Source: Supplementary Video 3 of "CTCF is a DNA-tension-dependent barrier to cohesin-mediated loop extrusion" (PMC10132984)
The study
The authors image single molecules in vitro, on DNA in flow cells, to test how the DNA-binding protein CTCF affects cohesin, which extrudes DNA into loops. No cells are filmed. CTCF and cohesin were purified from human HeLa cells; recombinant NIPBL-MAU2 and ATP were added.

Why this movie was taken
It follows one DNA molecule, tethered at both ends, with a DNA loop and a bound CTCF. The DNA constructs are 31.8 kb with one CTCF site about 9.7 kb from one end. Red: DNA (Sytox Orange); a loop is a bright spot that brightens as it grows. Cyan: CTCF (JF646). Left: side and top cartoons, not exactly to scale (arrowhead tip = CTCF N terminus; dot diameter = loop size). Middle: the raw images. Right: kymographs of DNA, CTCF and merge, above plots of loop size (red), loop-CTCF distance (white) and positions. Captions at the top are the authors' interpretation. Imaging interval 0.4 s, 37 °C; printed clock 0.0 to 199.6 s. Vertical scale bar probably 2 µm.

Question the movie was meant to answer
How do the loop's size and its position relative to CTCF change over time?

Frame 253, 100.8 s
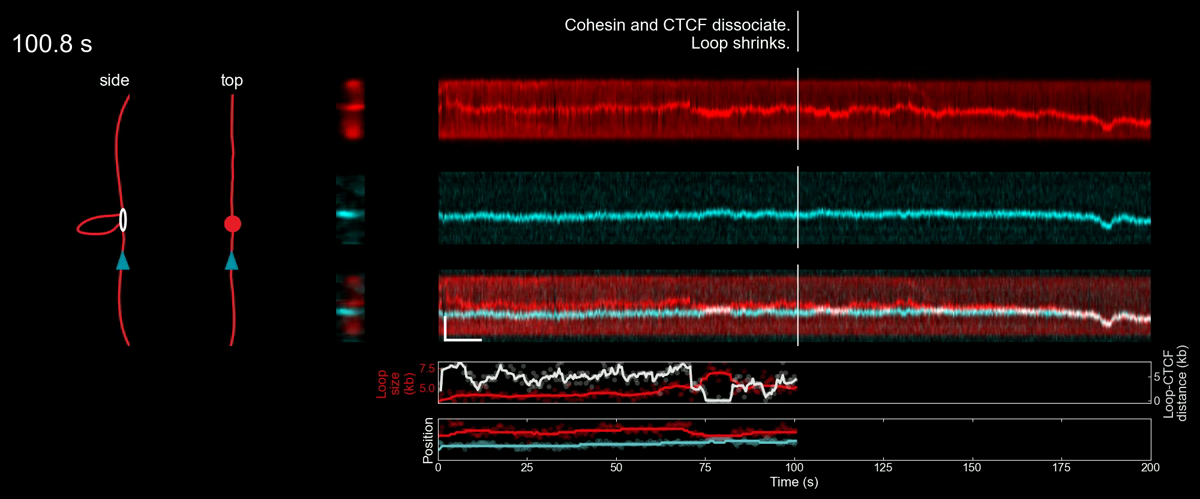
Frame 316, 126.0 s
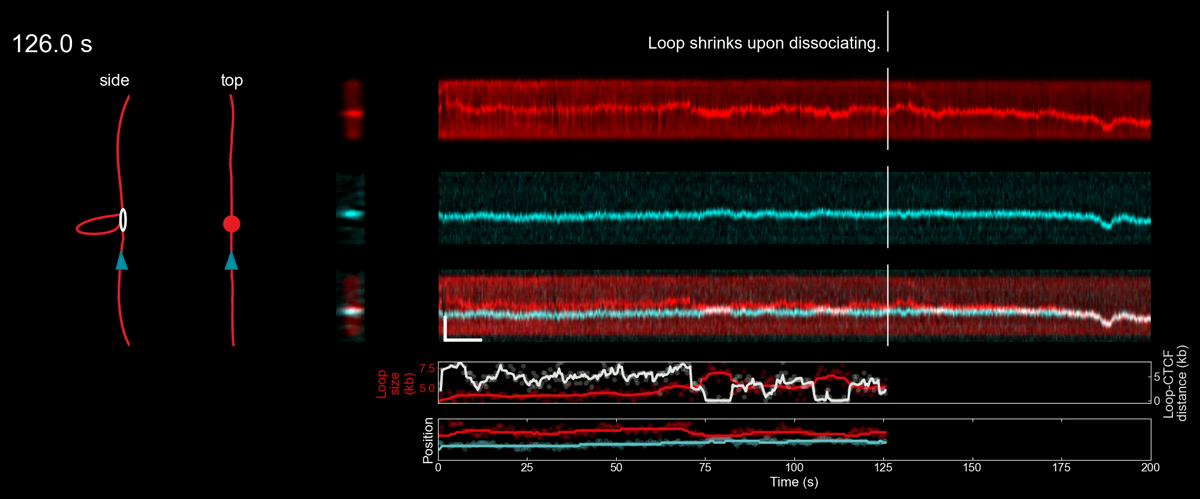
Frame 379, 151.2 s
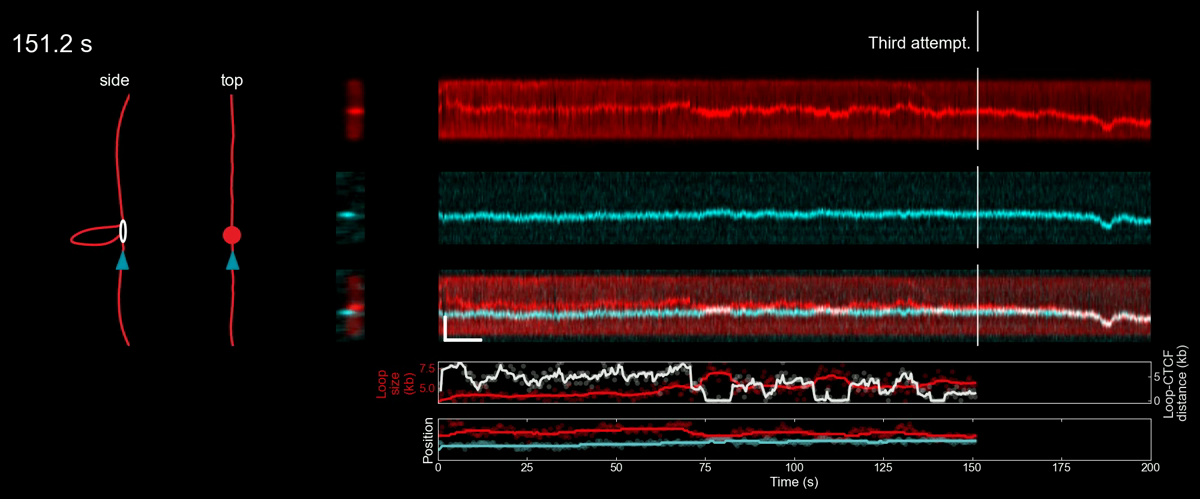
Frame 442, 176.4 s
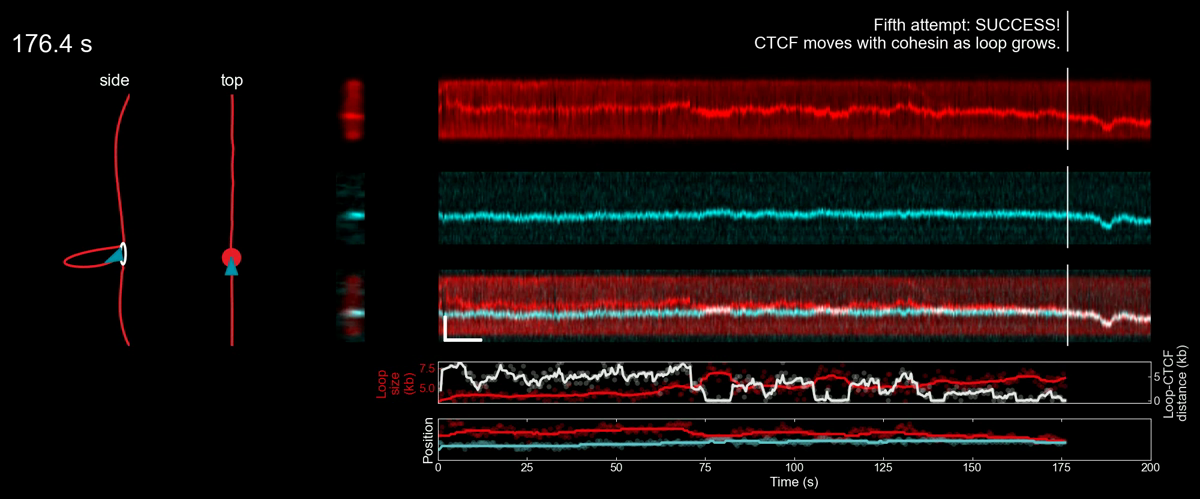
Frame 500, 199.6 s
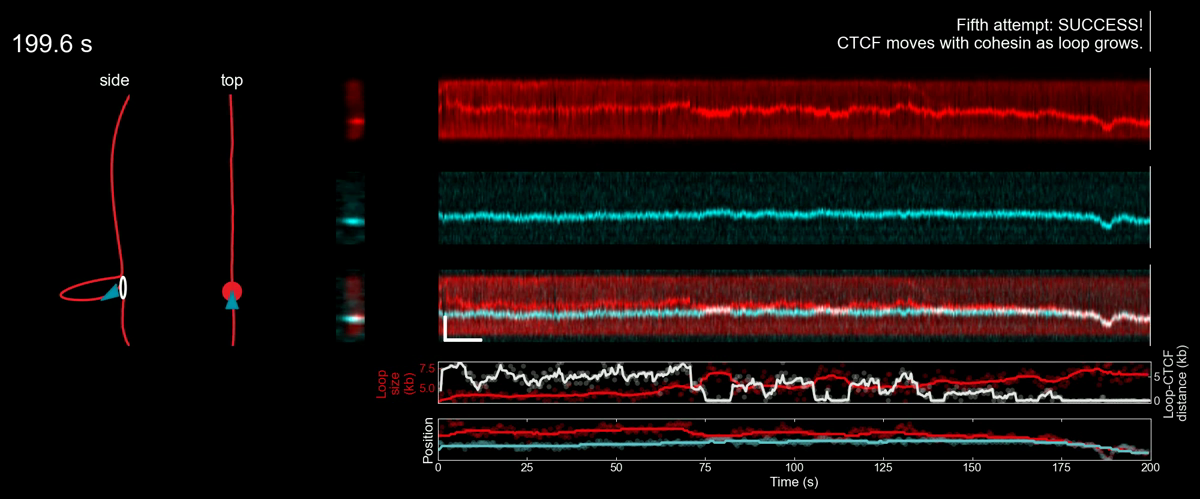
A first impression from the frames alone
Cohesin and CTCF travel together while the loop exchanges DNA: near side shortens, far side lengthens, loop size levels off. Loop-CTCF distance stays near zero for over 20 s and both spots move toward CTCF's nearer anchor. From the notes' measurements, the loop peaks near 7.5 kb and then holds near 7 kb, the near side loses 2-3 kb and the far side gains about 2 kb. Most of the late phase is therefore loop translocation, not the growth named in the caption. Inference: cohesin grips CTCF or its DNA, reels from beyond it and leaks DNA on the opposite side, with tension capping loop size. Sliding of CTCF ahead of the loop base, or an off-site CTCF, would look alike. If CTCF is inside the loop, its site no longer marks the loop boundary.

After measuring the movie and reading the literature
Loop passes CTCF, then slides, barely growing
In this one DNA molecule, once the loop-making motor cohesin gets past the CTCF roadblock, the loop first grows slightly and then travels with CTCF towards one DNA end, with DNA lost ahead roughly matched by DNA gained behind, a kind of movement the authors already mention.

What cannot be tested comes first. Neither cohesin nor the CTCF site is labelled, and there is no mutant or washout, so mechanism is inference. The central exchange is seen in one of the two passing events filmed.

In the last 25 s of this movie the loop and CTCF move together towards the lower anchor, nearer CTCF. Measured as fractions of the 31.8 kb molecule, the near side loses about 3 kb and the far side gains about 3.5 kb relative to the preceding attempts. Removing frames clipped by the strip does not change this, and synthetic profiles with known lengths are recovered within about 0.1 kb. DNA ends stay fixed and far-side brightness per pixel is kept, so drift and bowing fail.

Whether the loop grows overall depends on the starting point: -0.4 kb from the third/fourth attempts, not distinguishable from zero, but +0.6 kb from the seconds just before capture or from all frames after the first block, and -1.35 kb from the first block itself. Within the phase, about 0.9 kb of growth comes first, at the near side's expense; then a quick excursion towards the anchor springs back within about 2 s with CTCF following; the end state shows exchange without growth. The authors' trace peaks near 7.3 kb and settles near 6.7. So the caption 'as loop grows' describes only part of the phase, and most of the near-side loss reappears on the far side.

The best reading is loop translocation after passing: intake from CTCF's side roughly balanced by loss on the other. Passive slipping, or CTCF dragged off its site, remains possible. My test of whether CTCF leads or sits in the loop fails, because a similar offset drift appears inside a stationary block in Video 5. The tension-cap idea is poorly supported: this molecule held a larger loop earlier.

Among four other movies, Video 2, the only other passing event, repeats the co-movement but not the exchange: its loop gains 3.1 kb, its near side loses 3.0 and its far side is unchanged. Blocked loops in Videos 1 and 5 do not translocate, and Video 4 moves the other way while growing.

The paper already covers this in kind: its text says loops occasionally translocate without increasing in size, citing Fig. 2c,d, and Extended Data Fig. 8a appears to plot this molecule with loop size falling during 'Pass'. What is left is a two-sided DNA budget for one molecule, a small refinement.

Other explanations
(a) Passive diffusion or slipping of the loop base, CTCF carried along: about 18%. For: fast reversal, step-like excursion. Against: net one-way near loss over 25 s; one molecule cannot decide.
(b) CTCF off its site, pushed or dragged at the loop base: about 12%. For: no site marker, spots unresolved. Against: CTCF stays during the spring-back. My offset test does not decide: CTCF shifts -1.18 px [-1.62, -0.73] relative to the first block here, but an offset drift of -0.63 [-0.98, -0.26] also occurs inside the stationary block of Video 5, and Video 2 gives -0.42 [-0.82, 0.11] from contact to plateau.
(c) Drift or bowing: below 3%; fixed edges, far-side brightness per pixel kept.
(d) Display, clipping or fit artefact: below 3%; unclipped frames agree and synthetic profiles are recovered.
(e) Tension as the cap on loop size: untested. My estimate is about 0.10-0.12 pN late, below the authors' median stall of about 0.15 pN, and this molecule held a larger loop during the first block, so tension alone explains the plateau poorly.

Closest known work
PMC10132984 (source; text passages and figures opened): same co-movement and translocation without growth. Left as new: only the two-sided DNA budget of this one molecule and its brief reversing excursion.
PMC10132971 (Smc5/6, passages opened): non-looping molecules translocate at 1.5 kb/s; no CTCF, no loop.
PMC12699295 (CTCF conformations, passages opened): PDS5A and CTCF encounters; no passing loop.
PMC10199080 (roadblocks, abstract only, not opened): large roadblocks pass SMC complexes.
Barth et al. (direction switching) and Zhang et al. 2023 (CTCF and R-loops) not found by search, not read; a fuller account of loop slipping or diffusion may be there.

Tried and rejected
Absolute Sytox totals: frames are rescaled. A centroid-based fit failed on small early loops but gave the same late direction. DNA beyond the CTCF spot: unsteady, loop falls inside the integral. CTCF-loop offset as inside-versus-ahead test: dropped, because a similar-sign drift occurs in a stationary block. My first report's claim that Video 2 repeats the finding: narrowed, since only the co-movement repeats. Video 2 fits at 80-87 s (spot at the anchor) and in its early frames (DNA end caught) not used for kb.

